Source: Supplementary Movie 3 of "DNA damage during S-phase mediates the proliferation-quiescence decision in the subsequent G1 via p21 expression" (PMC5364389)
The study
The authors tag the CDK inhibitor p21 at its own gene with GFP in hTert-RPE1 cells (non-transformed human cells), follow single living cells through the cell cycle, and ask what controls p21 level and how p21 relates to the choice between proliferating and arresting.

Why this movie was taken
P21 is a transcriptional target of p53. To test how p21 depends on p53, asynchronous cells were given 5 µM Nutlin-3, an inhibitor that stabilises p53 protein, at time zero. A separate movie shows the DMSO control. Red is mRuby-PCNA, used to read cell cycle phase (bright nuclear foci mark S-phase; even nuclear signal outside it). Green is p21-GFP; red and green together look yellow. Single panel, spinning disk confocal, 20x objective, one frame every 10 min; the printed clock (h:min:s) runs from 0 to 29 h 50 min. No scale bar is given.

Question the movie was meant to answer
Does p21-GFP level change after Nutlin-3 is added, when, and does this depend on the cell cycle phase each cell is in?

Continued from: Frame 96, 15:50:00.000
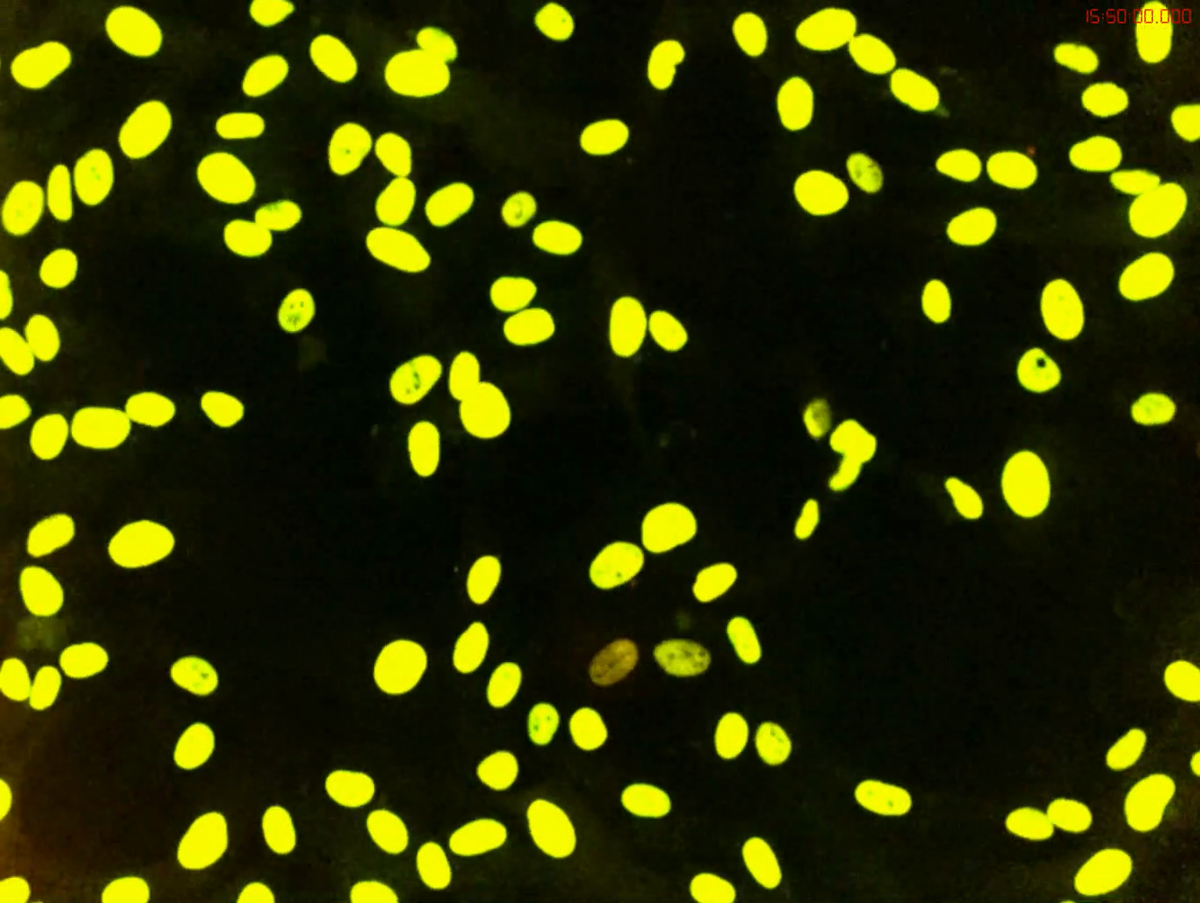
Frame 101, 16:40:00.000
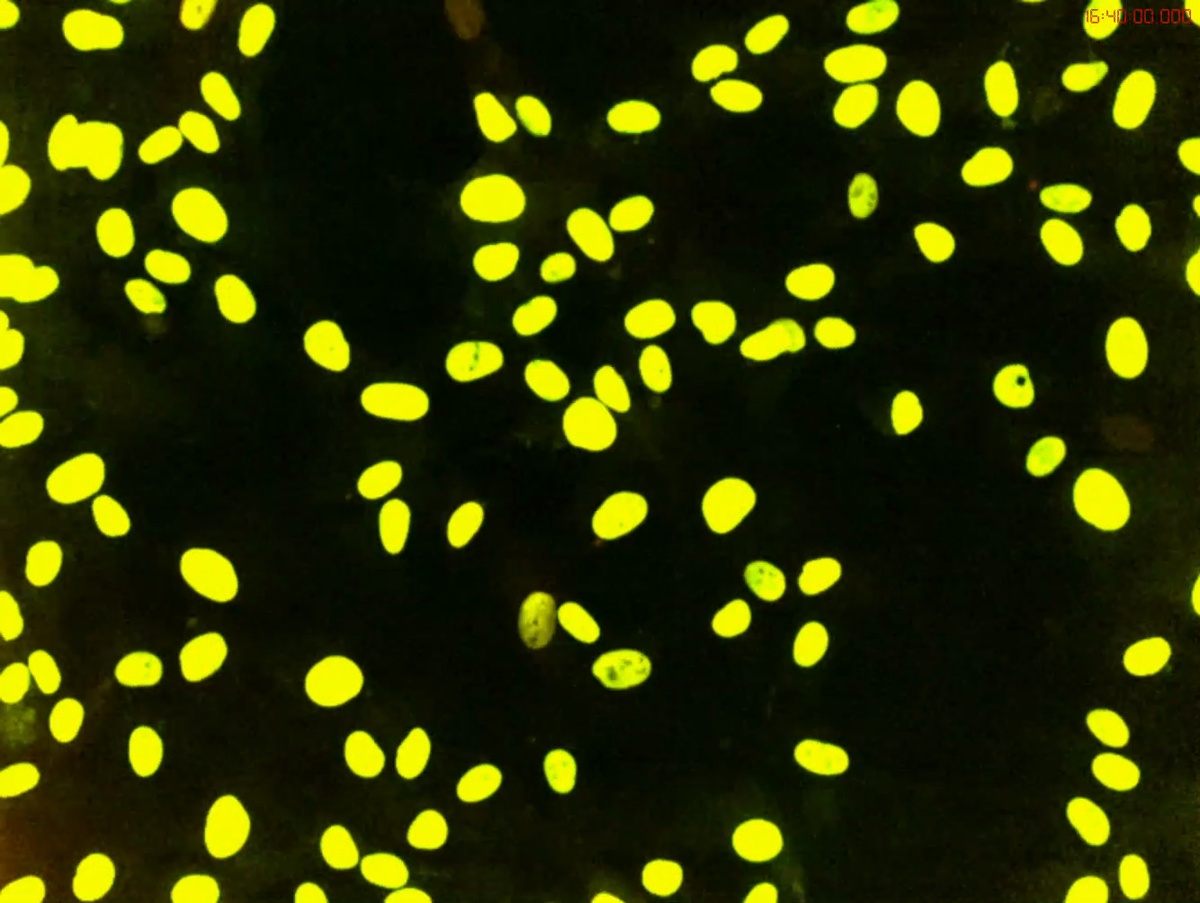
The last cells to leave S-phase are still building up p21, and the rate is now easier to judge. The PCNA-rich nucleus in the lower centre has gained clear p21-GFP over 50 minutes, though it remains below most cells. Its intermediate neighbour brightened within about 30 minutes and now approaches display saturation around dark patches, probably nucleoli that exclude both proteins. Neither shows distinct PCNA foci, so both fit synthesis refilling the p21 pool after replication-linked destruction has ended, with one cell ahead of the other.

Exceptions remain. A dim, PCNA-dominated nucleus re-entered from the right edge at about 16:00; it is very probably the smooth, low-p21 cell that drifted out there at 15:20, so it has resisted the drug far longer than its former neighbours. Another lies at the upper edge. Neither has resolvable foci; S-phase is possible, but unproven.

The cells also keep moving: nuclei change neighbours and line the edges of newly opened gaps, more than a shared field shift explains. The cells crumpled at 15:40 have mostly regained smooth, separate nuclei. High p21 evidently leaves motility intact. I see no convincing mitosis.

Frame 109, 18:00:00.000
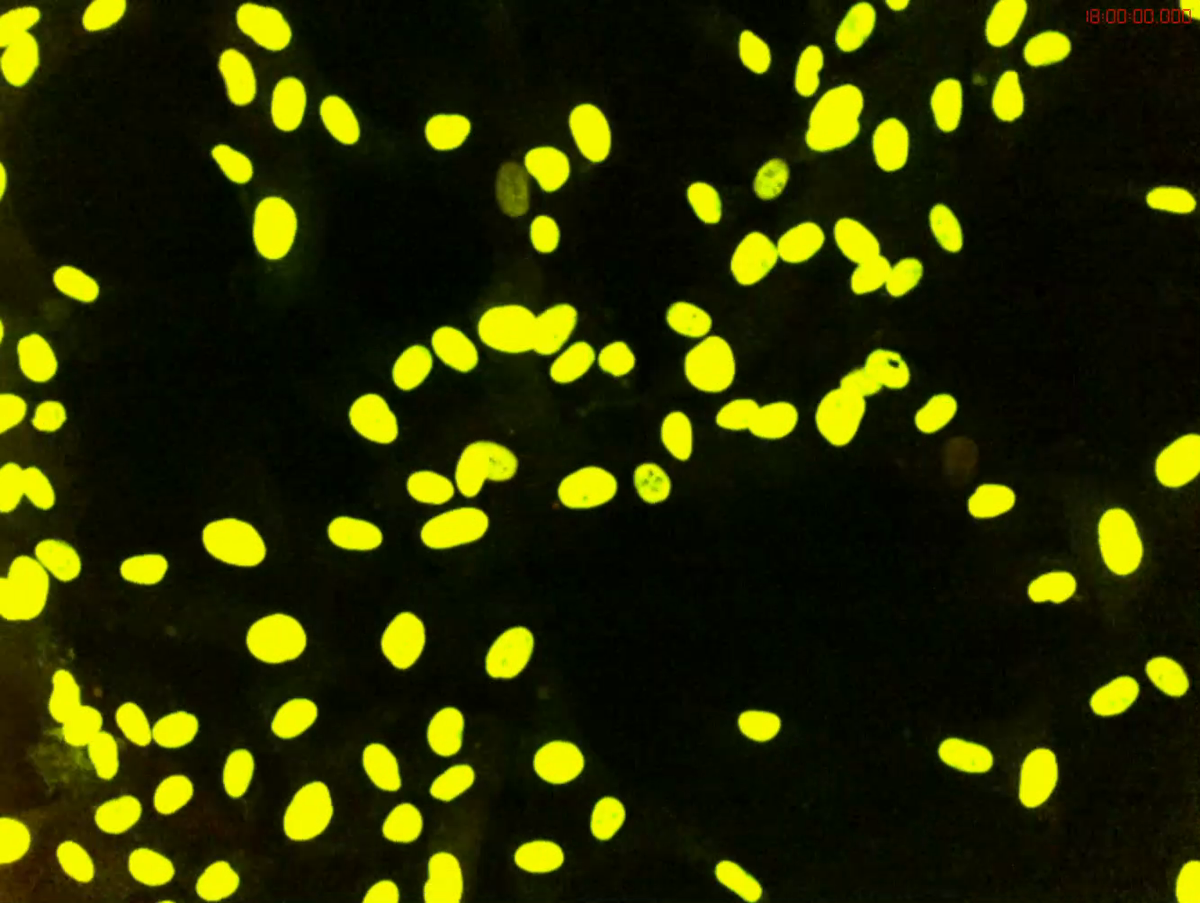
The two exceptions have now diverged, showing that the remaining low-p21 cells are not all in the same state. The cell that was at the upper edge has moved into the field and begun to accumulate p21-GFP: its nucleus was PCNA-dominated at 16:40 and has shifted visibly towards p21 by about 17:50, though it stays far dimmer than its neighbours. It probably left S-phase and so lost PCNA-linked destruction of p21, but I saw no foci disappear, so a late p53 response is also possible. The dim cell toward the right has gained no evident p21 in 80 minutes. It may still be replicating with unresolved foci, or it may respond poorly to Nutlin-3.

The PCNA-rich cell in the lower centre has probably caught up to near saturation, though it and its neighbour became hard to tell apart as they moved. Cells still rearrange around a widening gap, so motility continues. I see no convincing mitosis.

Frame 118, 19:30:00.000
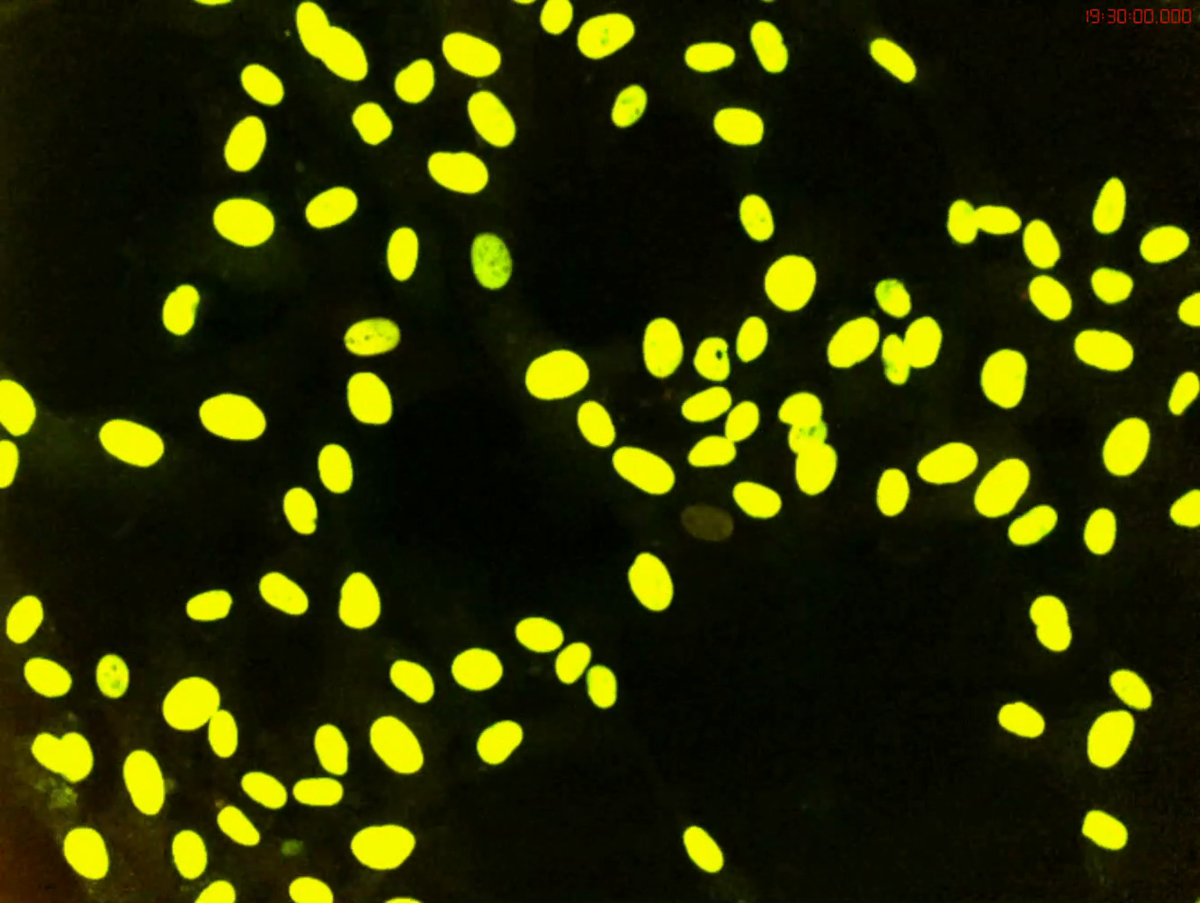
The last clear holdout now appears to be joining the p53 response. The dim cell toward the right was still PCNA-dominated at 18:00, but its nucleus shifted gradually toward p21-GFP over the following hour and now carries a faint mixture of both. This weakens my suggestion that it responds poorly to Nutlin-3; it was probably delayed. The cell that began accumulating p21 earlier kept brightening throughout, and p21 now dominates its weaker PCNA signal, with dark patches that are probably nucleoli.

The two cells therefore follow a similar course, staggered by over an hour. Release from S-phase, with loss of PCNA-linked p21 destruction, would explain this stagger under one shared drug treatment. However, neither showed resolvable foci, and their low PCNA makes foci harder to detect, so late p53 activation remains possible.

Elsewhere p21 stays high, with no convincing replication foci or mitosis, while cells continue rearranging along the gaps. The arrest looks sustained.

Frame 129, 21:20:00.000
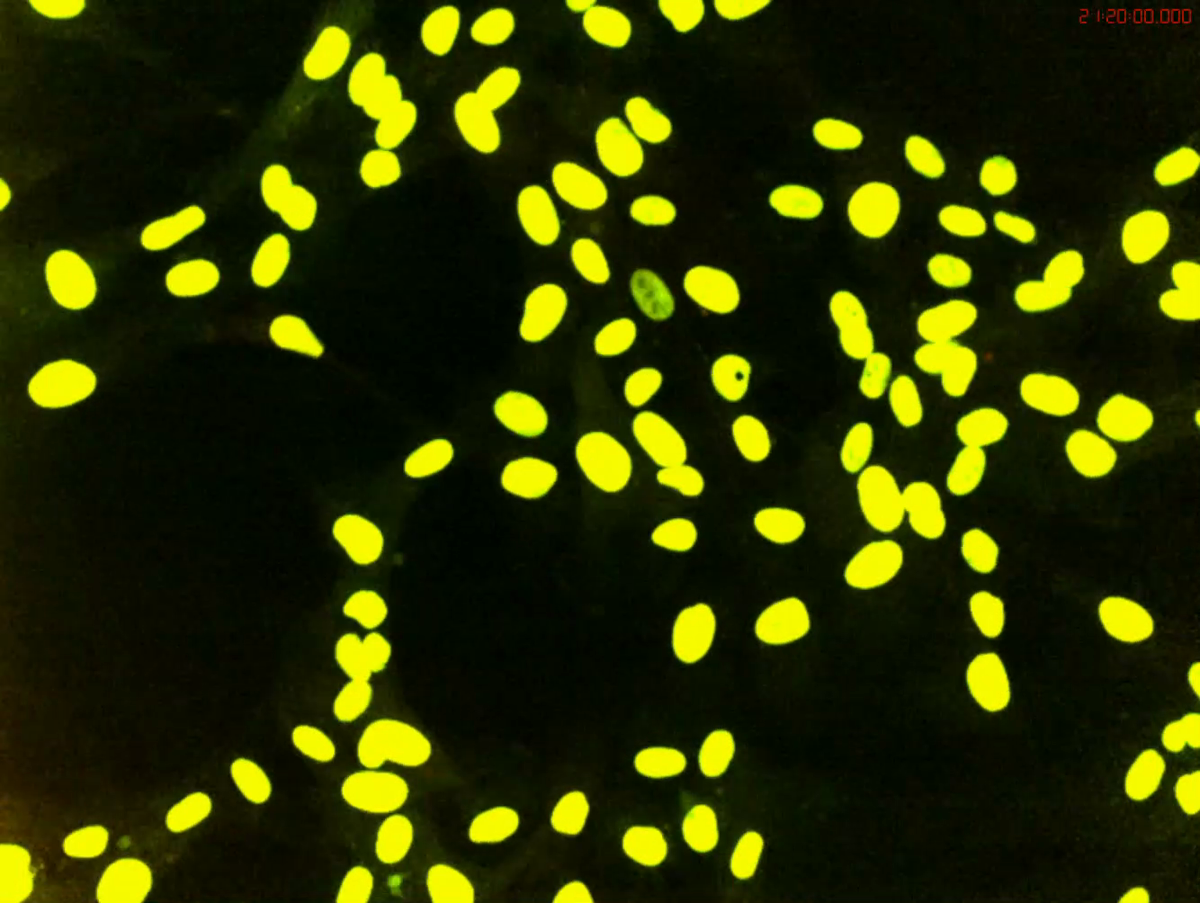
The last holdout has now fully committed to the p53 response. Its dim nucleus held a faint p21-PCNA mixture until about 20:20, brightened by 20:40, and is now clearly dominated by p21-GFP, with dark patches that are probably nucleoli. It moved past several neighbours, but it was the only dim nucleus in view throughout, so it is probably one cell. This confirms delayed, not absent, responsiveness to Nutlin-3. A slow start followed by a faster rise fits p21 synthesis outpacing its destruction, perhaps after S-phase, but no foci were resolved and late p53 activation remains possible.

The cell that responded before it has probably reached near saturation, repeating the same staggered course.

I now see no PCNA-dominated nucleus, replication foci or convincing mitosis in view, consistent with sustained arrest. The cells still migrate, and their nuclei line strands around widening gaps, so high p21 does not stop movement.

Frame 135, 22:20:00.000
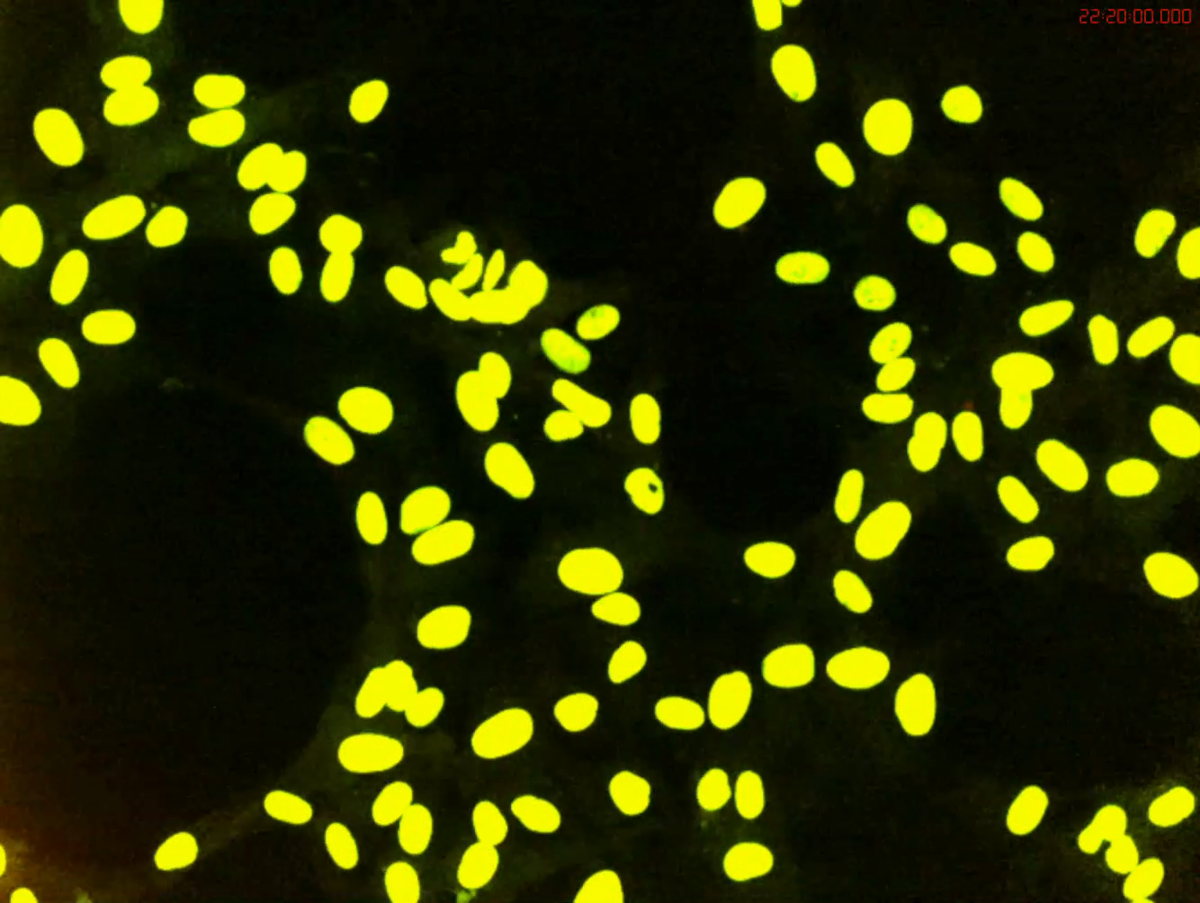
The arrested cells hold their high p21, but the layer they form has mechanically given way. Between 22:00 and 22:10, about four nuclei above the central strand vanished from their places as a crumpled cluster appeared next to the strand, leaving bare space behind. The likeliest reading is that these cells lost adhesion and their tensed, actomyosin-driven sheet recoiled, piling up and folding their nuclei. The lobed, sliver-like shapes could also mean nuclear fragmentation in dying cells, or a floating clump that landed. Ten minutes is fast for crawling, so detachment and retraction, as in the smaller recoil at 15:40, probably help migration to widen the gaps.

The last holdout brightened steadily over the hour and now approaches its neighbours, completing its delayed p21 accumulation. I see no PCNA-dominated nucleus, replication foci or convincing mitosis. The cluster's slivers are not good evidence of division, since they arose with the collapse, so the arrest still looks sustained.

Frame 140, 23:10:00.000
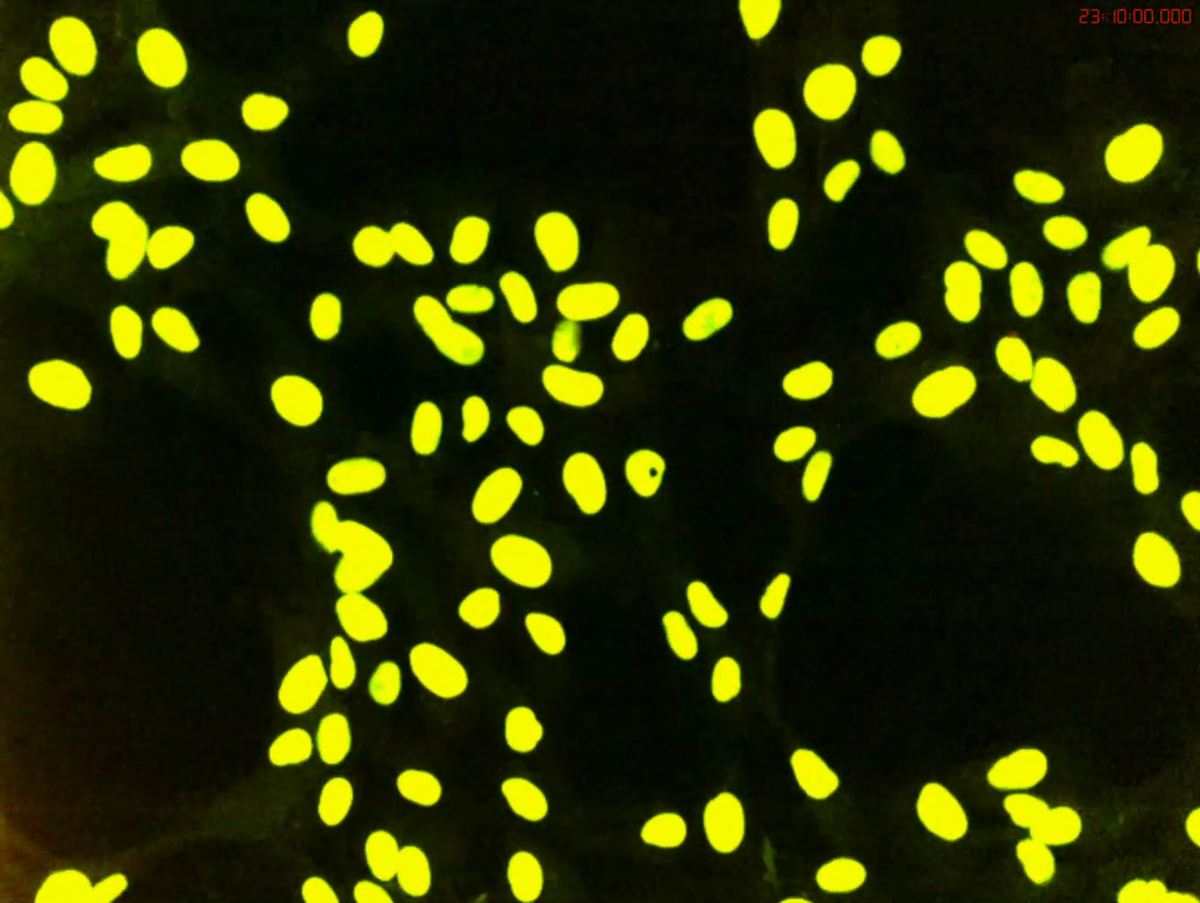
The arrested cells are recovering from the collapse, which shows that the crumpled cells were alive and still contractile and adhesive. The folded slivers beside the central strand opened out by about 22:50 into separate, mostly smooth oval nuclei, and the cells have since spaced themselves further apart. Nuclei that unfold this completely were probably compressed when the sheet recoiled, so nuclear fragmentation in dying cells, which I raised earlier, now looks unlikely. Respreading probably relies on new adhesions and actin-driven protrusion, though neither is labelled.

Tension is meanwhile reshaping the layer elsewhere. The bridge between the central and right-hand groups thinned to a sparse line, with several narrow nuclei along it, as the gap beside it widened. Cells there are probably being stretched between better-anchored neighbours while also crawling.

p21-GFP stays high through all this, with a few weaker nuclei still p21-dominated. I see no replication foci or convincing mitosis, so mechanical disruption did not visibly reverse the arrest.

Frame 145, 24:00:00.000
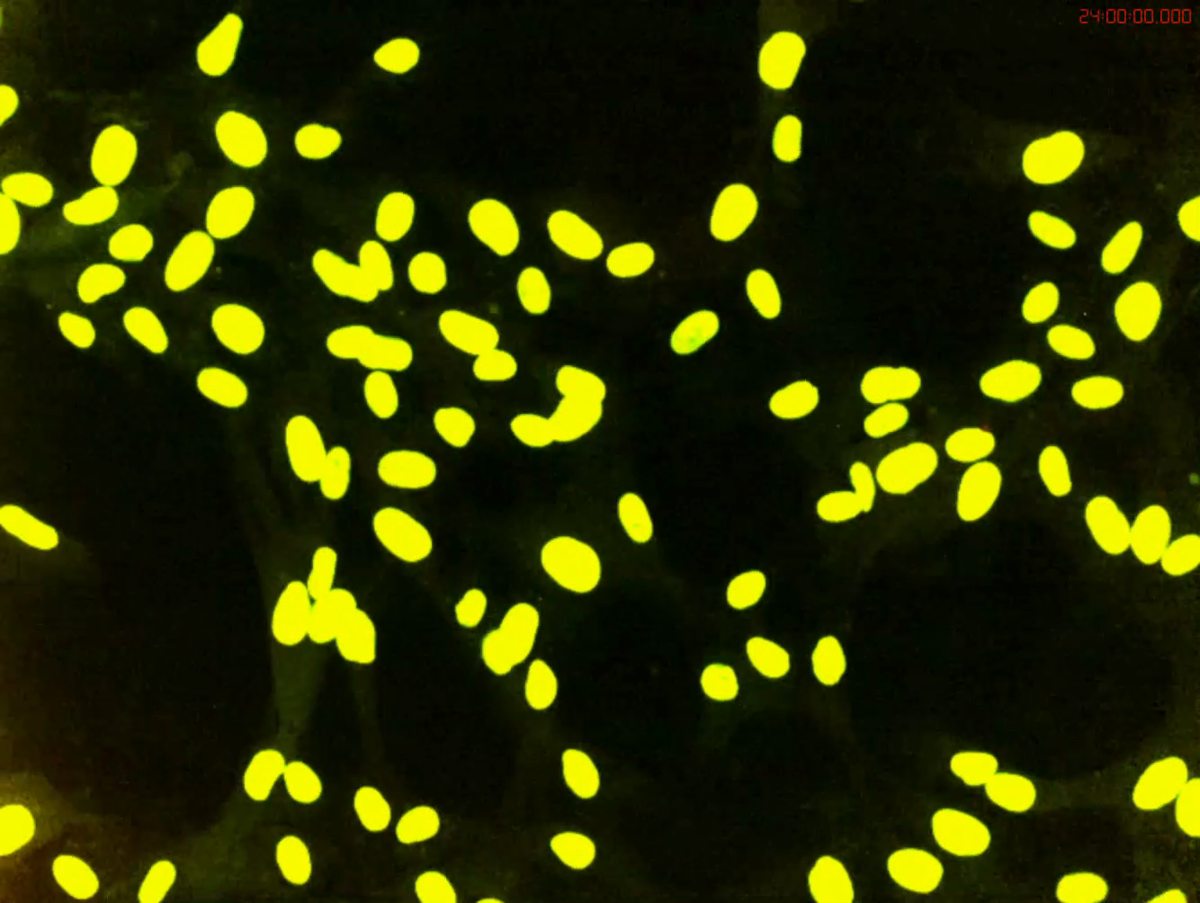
The arrested cells keep remodelling their layer while holding p21 high. The lower part of the central strand, a nearly continuous column of nuclei at 23:20, split between 23:30 and 23:40 and kept parting. By 24:00 a tight cluster of nuclei sits above an almost nucleus-free stretch crossed by faint bands of signal, probably cell bodies drawn out between anchored ends. The bridge toward the right-hand group briefly became a single file, then broke, leaving four separate nuclei. Pulling by contractile neighbours, crawling, or both could do this, since neither actin nor adhesions are labelled.

One patchy, weak nucleus in the upper central group became more even and nearly as bright as its neighbours by 24:00. That could be continued p21 accumulation, or the nucleus flattening into focus after the collapse. A nearby curved mass formed as neighbouring nuclei came together, so it is not evidence of division or nuclear lobing. I see no replication foci or convincing mitosis, although saturation could hide fine foci.

